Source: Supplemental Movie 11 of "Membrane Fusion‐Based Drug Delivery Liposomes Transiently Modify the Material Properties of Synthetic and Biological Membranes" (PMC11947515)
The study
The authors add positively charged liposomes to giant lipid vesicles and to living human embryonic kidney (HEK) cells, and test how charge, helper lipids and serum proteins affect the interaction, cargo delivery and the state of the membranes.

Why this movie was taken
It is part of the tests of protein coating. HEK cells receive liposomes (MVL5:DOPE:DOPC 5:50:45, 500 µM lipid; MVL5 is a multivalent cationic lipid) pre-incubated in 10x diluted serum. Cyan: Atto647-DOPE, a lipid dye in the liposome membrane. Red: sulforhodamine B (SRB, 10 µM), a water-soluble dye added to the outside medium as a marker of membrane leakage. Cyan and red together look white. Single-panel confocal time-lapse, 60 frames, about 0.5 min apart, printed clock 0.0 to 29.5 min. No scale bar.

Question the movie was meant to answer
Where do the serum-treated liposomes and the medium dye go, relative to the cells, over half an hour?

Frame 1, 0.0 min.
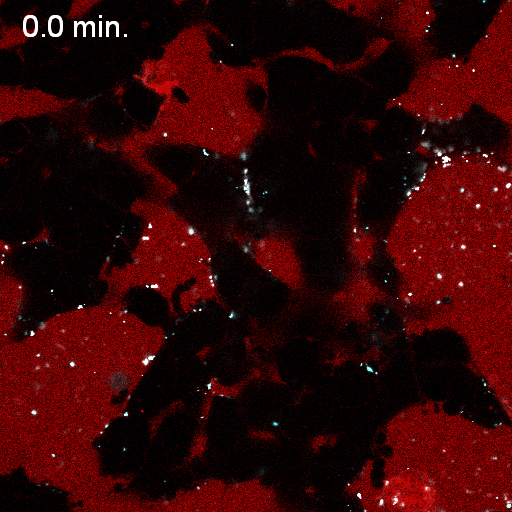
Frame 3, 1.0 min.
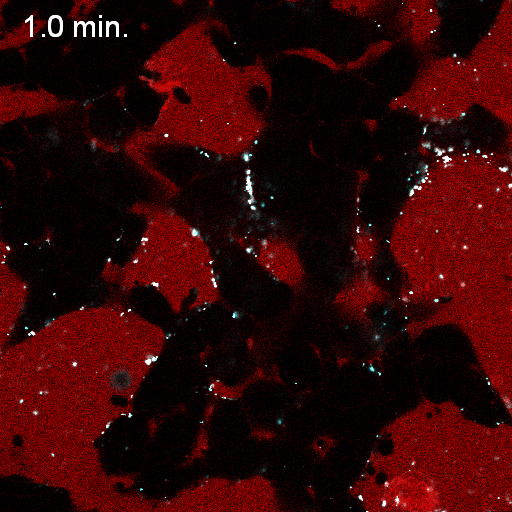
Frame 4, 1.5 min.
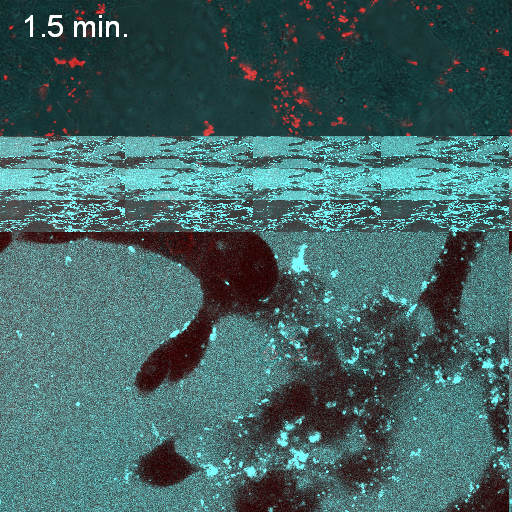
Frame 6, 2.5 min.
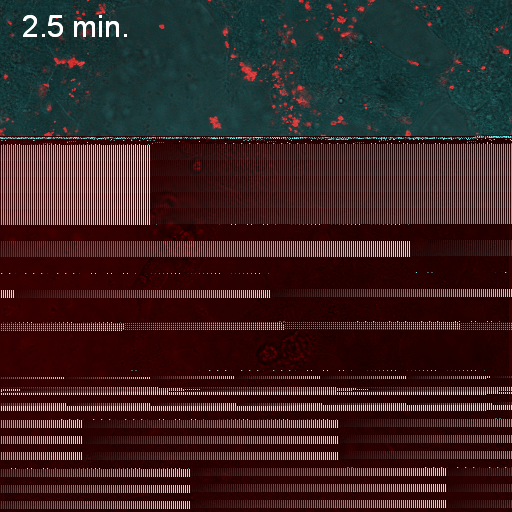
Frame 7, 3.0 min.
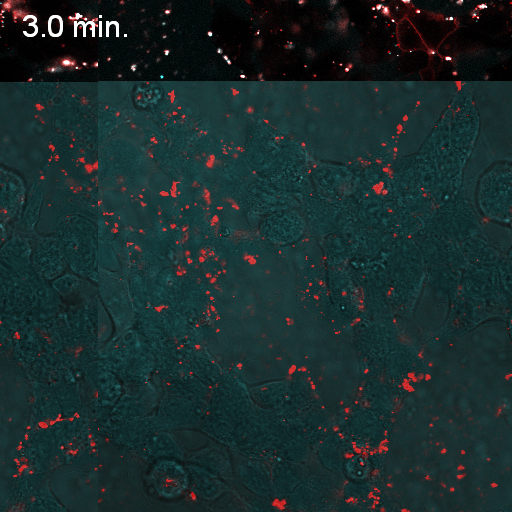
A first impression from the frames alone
Haze, string and branched form may be one tall lipid-dye-rich structure seen at three depths. Seen: near-substrate sections (frames 1-3, 19-37) show a short bent string that is mainly Atto647-DOPE. Higher sections (frames 10-17) show a bright diffuse haze close to the same place. The section used from frame 38 shows a larger branched body there, clearest in frames 51-60. The notes treat the haze as possible limited lipid transfer or out-of-focus aggregates, separate from the string. Inference: their close overlap suggests one anchored structure extending through much of the cell's height. It could be a lipid-dyed membrane invagination or tubule system, a cleft packed with liposomes, or an aggregate wedged between cells. SRB is weak relative to lipid dye, so the structure may be poorly open to medium. A local route into one cell would differ from both whole-membrane fusion and scattered endocytosis.

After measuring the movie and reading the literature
Liposome lipid extends along one cell-cell gap
The haze, string and branched form are not shown to be one tall object: at one site in one movie, liposome lipid sits at a junction between cells and extends along one arm of it, with a round bulb on a thin neck, while the string lies to one side and never visibly joins it.

The first reader proposed that a haze, a bent string and a branched form near the lower-right cell are one tall lipid-rich structure seen at three depths. All three are real, but their unity is not supported, and the tests that would settle it (z-stack, bleaching, markers) cannot be run on this movie.

String and branched body are well separated sideways in every time block, and from frame 38 they sit side by side in one optical section. They joined in 0 of 23 frames, while a round bulb and the body joined in 14 of 23; threshold bridging gives the same answer in all 11 time blocks. Beads in frames 10-13 point from body to string, so a link out of plane remains possible.

The 'cell' is a cluster of cells outlined by thin lines of the medium dye SRB, and the body lies on such a line (a check picture). From frame 44 lipid extends along one arm: the signal rises from 20 to 212 while its flank stays at 4-13. This is one arm at one site. SRB clearly preceded lipid in only 6 to 9 of 14 columns, and the middle of the arm showed none, so part of the path may be on or in a cell. Elsewhere in the field at most 2 of 89 lipid-dark SRB ridges gained lipid, and one nearby gap stayed dark. Some slow drift of the red pattern means focus or shape change may contribute.

At the body, red is about that of open medium, which speaks against a closed structure there. String and bulb are poorer in red, but their values lie near the lowest seen in saturated cyan pixels and may be crosstalk. Frames 18 and 38 mix channels from different depths and must not be used for colour.

My explanation, at about 55%, is liposome material at a cell-cell junction that extends along one arm, with the haze as blurred or tilted signal from that site and the string as a separate object. Whether the body is continuous membrane or packed particles is unknown.

Movies 10 and 2 show no clear counterpart (0 of 2). In the paper, the passages read and Figures 5, 6 and 7 show only spots, puncta and sketches; Figure S24, the still of this experiment, could not be opened. The nearest paper opened describes fast branched tubules from internalised amino-lipid liposomes. A modest, single-site observation.

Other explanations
1. One continuous lipid-dyed structure including the string: about 10%. For: beads in frames 10-13; bulb and string each visible in two sections. Against: joined in 0 of 23 frames and 0 of 11 time blocks, where the bulb-body test is positive. An out-of-plane link cannot be excluded.
2. Body, arm and bulb lie on or inside one cell (tubule, surface fold or internal aggregate) rather than in a gap: about 25%. For: no early SRB in the middle of the arm; bulb SRB near the crosstalk floor. Against: inner arm and body lie on an SRB line.
3. Refocus, tilt or cell movement brings the arm into view: about 10%. For: red pattern drift. Against: neighbouring SRB line steady at 21-23; cyan area outside the region up 8% (5211 to 5617) against 62% inside (257 to 417), frames 40-58.
4. Endosomal or lysosomal tubule for the string alone: about 30%. For: low SRB, changes shape. Against: present in frame 1; no marker.
5. Continuous membrane versus packed particles for the body: cannot tell. For membrane: smooth neck; bulb red excess 57 off-centre against 32 at centre while cyan is saturated. For particles: beaded early arm (frames 38-46).
6. Debris of a damaged cell taking up lipid: under 10%, no marker.

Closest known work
Nearest opened: PMC4637876. Liposomes of an amino lipid (OO4) with DOPE in NIH3T3 cells give a branched, very fast tubule network from internalised aggregates; DOTAP:DOPE gave none. Same: branched lipid-dyed forms from aggregates of a multi-amine lipid plus DOPE. Differs: there inside cells, up to several microns per second, no medium dye. Left as possibly new: slow extension along one partly SRB-marked cell-cell line, at one site.
PMC8288177 (opened): protein corona switches cationic liposomes from fusion to endocytosis in MCF-7 cells. Same: serum effect. Differs: lysosomal spots.
PMC6669649 (opened): PC-type cationic liposomes stick to CHO cells as speckles. Same: surface accumulation. Differs: no extension along a gap in the passages read.
PMC8666849 (opened): lipid nanoparticle cargo in endosomal recycling tubules at nanometre scale; a lead for the string only.
PMC5855568 (not opened, abstract only): composition decides fusion versus endocytosis.

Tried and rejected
Using frame 18 to call the string SRB-free: rejected, channels come from different depths. Taking the jump at frame 38 as growth: rejected, a refocus. SRB-poverty as proof of closure: rejected for the body, unresolved for string and bulb, which sit near the lowest values of saturated cyan pixels. A gap mechanism general to the field: rejected, at most 2 of 89 lipid-dark ridge segments gained lipid. Pre-existing SRB along the whole arm: rejected, 6-9 of 14 columns. Uniqueness of the string: rejected, other elongated or SRB-poor objects exist. Physical size: not given, zoom and downscaling are unknown. Opening Figure S24: failed.

